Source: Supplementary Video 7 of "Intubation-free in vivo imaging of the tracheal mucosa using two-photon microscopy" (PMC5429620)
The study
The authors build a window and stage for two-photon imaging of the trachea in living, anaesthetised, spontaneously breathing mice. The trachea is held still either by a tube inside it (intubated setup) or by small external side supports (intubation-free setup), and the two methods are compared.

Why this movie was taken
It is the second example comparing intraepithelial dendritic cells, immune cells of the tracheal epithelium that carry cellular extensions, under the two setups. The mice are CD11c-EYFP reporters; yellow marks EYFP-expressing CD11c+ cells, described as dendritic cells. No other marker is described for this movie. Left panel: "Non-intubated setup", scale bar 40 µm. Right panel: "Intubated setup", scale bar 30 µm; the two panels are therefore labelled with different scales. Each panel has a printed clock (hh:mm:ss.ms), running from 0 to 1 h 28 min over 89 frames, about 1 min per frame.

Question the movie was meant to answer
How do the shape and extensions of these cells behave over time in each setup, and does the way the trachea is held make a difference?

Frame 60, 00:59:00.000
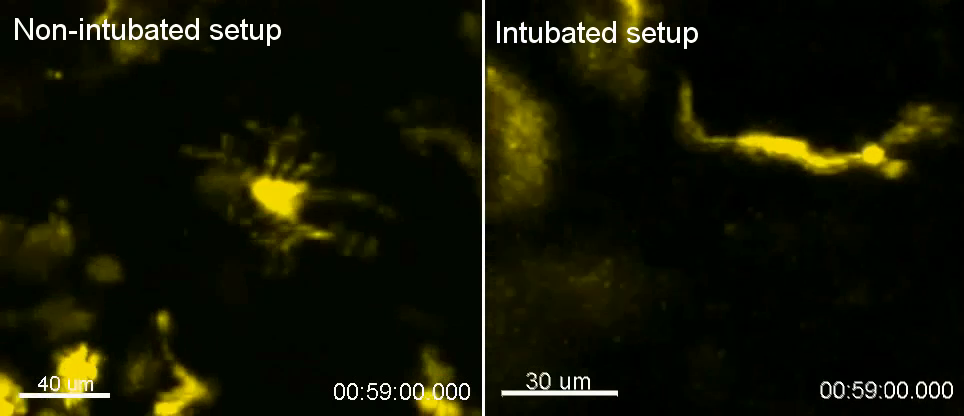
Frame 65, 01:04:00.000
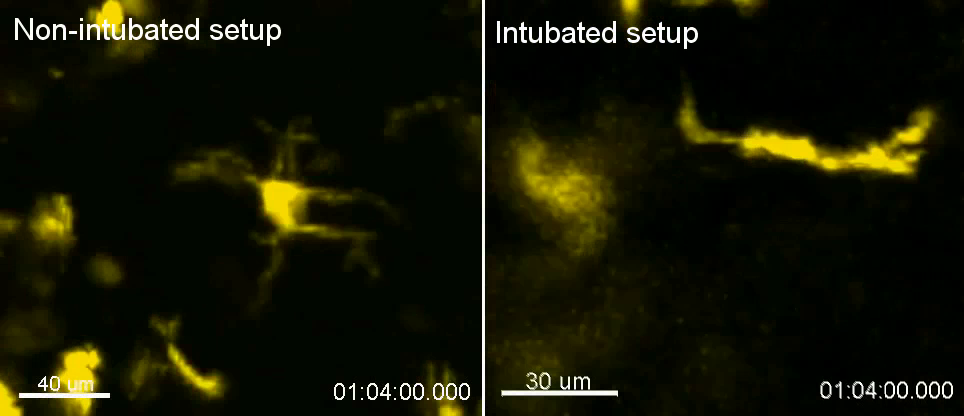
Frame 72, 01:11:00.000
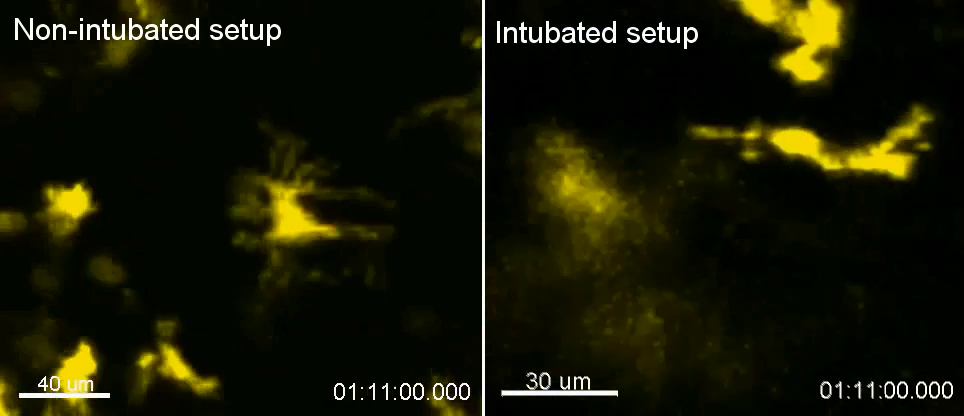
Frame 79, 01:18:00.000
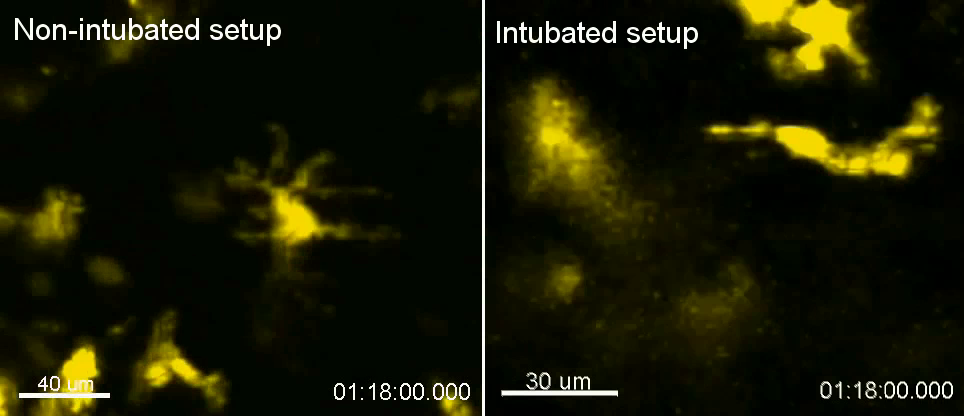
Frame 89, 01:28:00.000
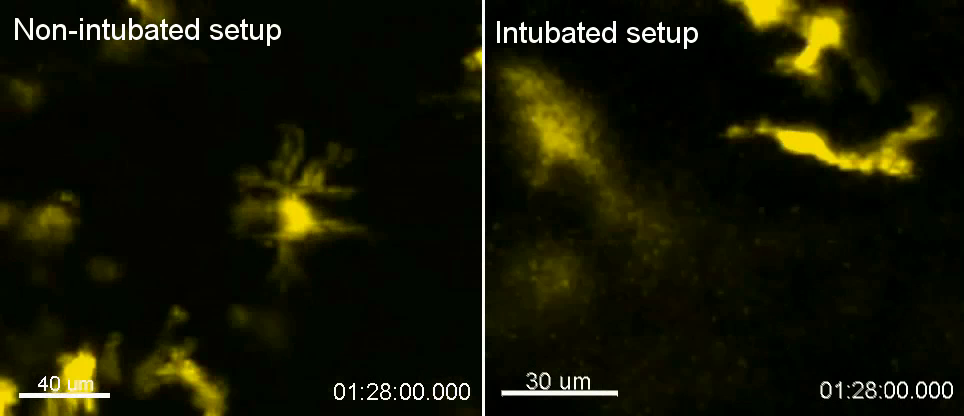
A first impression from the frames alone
Small dark holes give the far branches a foamy look late in the movie. In the frames, the far mass is smooth and uniformly bright at 49-68. By 76-79 it is mottled, and at 79, 83 and 89 it contains small rounded dark gaps between bright rims. EYFP fills the cytoplasm, so an enclosed dark spot should be something that excludes it. Candidates are macropinosomes, phagosomes holding unlabelled debris, or swollen vacuoles. The notes describe only beads and strands. The inference is that the cell has changed from reaching to engulfing, or is becoming vacuolated under stress, just as it stops remodelling. Gaps between intertwined thin branches, or lower signal with compression, could look the same.

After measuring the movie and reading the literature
"Foamy" dendritic cell: mottling real, vacuoles not shown
Late in the movie the far end of one dendritic cell, imaged with a tube in the airway, does become mottled, but only nine faint dark dots, each smaller than one inferred camera pixel, lie inside it, and they are more simply read as gaps between crowded branches of a shrinking cell than as vacuoles or engulfed material.

Tests first. Whether the holes are closed in 3D, and whether they hold fluid or debris, needs the raw stacks and a fluid-phase dye; neither can be tested here. Cause is therefore inference.

What is seen: in the one featured intubated cell, the far fork becomes mottled from about frame 79-80, later than the stated 73, while it dims. Texture peaks in frames 80-86 and falls back in 87-89.

The distinct holes are far weaker than described. Of 22 closed basins in frames 73-89, only nine, in 7 of 17 frames, lie within bright signal; many of the rest are gaps between branches. The nine are 2-10 % deep and smaller than one acquired pixel, taking about 1.5 um per pixel from the Methods and Video 4's field (inferred). One of nine is found again a minute later. Frames 79 and 89 contain none by this measure, though they look mottled.

Some measurements go against a dismissal. Interior spots do rise late, from 1 in 48 frames to 9 in 17, also per bright area. Video 6's intubated cell repeats this (5 of 48, 16 of 24, 8 of 17 frames). Non-intubated cells show few, but one of the two reaches 4 of 17 late. Texture correlates 0.53 between late frames, so it is not only noise. Re-clipping does not erase the spots, so lost saturation is not the whole cause.

The enrichment has a plain explanation: these cells are collapsing. In Video 6 the branches are seen curling and folding together at frames 51-60, and dark spots then lie in the seams or on a horizontal line that looks like a scan artefact. In the present cell, beads and prongs converge where the mottling later appears. I put gaps between crowded, under-sampled strands at about 70 %, on two intubated cells and without z data.

Vacuoles remain at about 10 %. Injected 1.5-2 um voids at 30-50 % contrast gave depths of 18-37, against 16 at most here, but 1 um faint voids would often be missed, and macropinosomes can be that small (PMC9630563). A change 'from reaching to engulfing' has no support: nothing is seen being taken up.

The source paper reports pulling back and rounding up, and neither its text passages nor Figs 1-3 nor Supplementary Figs 2-4 show holes. PMC4366375 describes tracheal dendrites extending and retracting over minutes. What remains new is only a late, resolution-limited mottling of unproven cause.

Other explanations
(1) Macropinosomes, phagosomes or stress vacuoles (about 10 %). For: late enrichment in 2 of 2 intubated cells; macropinosomes span 0.2-10 um (PMC9630563), and vacuoles of 1 um or less, or faint ones, are not excluded: injected 1 um voids at 20 % contrast gave depth 4.9 and were found in only 19 of 42 trials. Against: 1.5-2 um voids at 30-50 % contrast gave median depths of 18-37 and were found in 32-41 of 42 trials, deeper than any of the 9 spots (maximum 16); but voids were added in 2D after clipping, so detection is optimistic. No growth, no stable spot, no object taken up.
(2) Saturation had hidden an older texture (about 10 % as sole cause; may contribute). For: texture is higher with less saturation (Spearman -0.48, p = 0.012). Against: re-clipping late frames at gain 1.15-1.5 leaves 10-13 spots versus 9.
(3) Photon noise, scan lines or codec blocks as sole cause (about 10 %). For: most spots last one frame; strong 4 and 8 px codec periods. Against: coarser texture persists between frames (0.53) and interior spots rise only late.

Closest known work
PMC5429620 (source; passages and all three main figures opened): nearest for the same cells; reports retraction and rounding, not texture. PMC4366375 (passages opened): CD11c-YFP dendritic cells in mouse trachea extend and retract dendrites over minutes; same cell type and tissue, explanted and not intubated; no vacuole passage returned. PMC3458805 (passages opened): CD11c-EYFP airway cells by two-photon in lung slices, phagocytosis measured in separate cells; no vacuole passage returned. PMC9630563 (passages opened): review of macropinosomes, 0.2-10 um, including immature dendritic cells; not airway imaging. PMC4329815 and PMC9555864: search openings only. What is left as new: only a resolution-limited late mottling in shrinking cells, with no established cause.

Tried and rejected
My first reading, that enclosed gaps are equally common in non-intubated cells, held only for gaps between branches (floor >=30: 34 of 48 early frames in each non-intubated cell, at matched scale); with floor >=120 it failed and is withdrawn. Saturation alone: re-clipping does not remove the spots. Pure noise alone: texture persists. Pixel grid from image periodicity: only codec periods. Voids of 3-4 um at full contrast were missed at 0 of 42 by the detector, so injection is used only for 1-2 um. A stricter detector (depth >8) found 4 spots in 73-89. First script version failed.

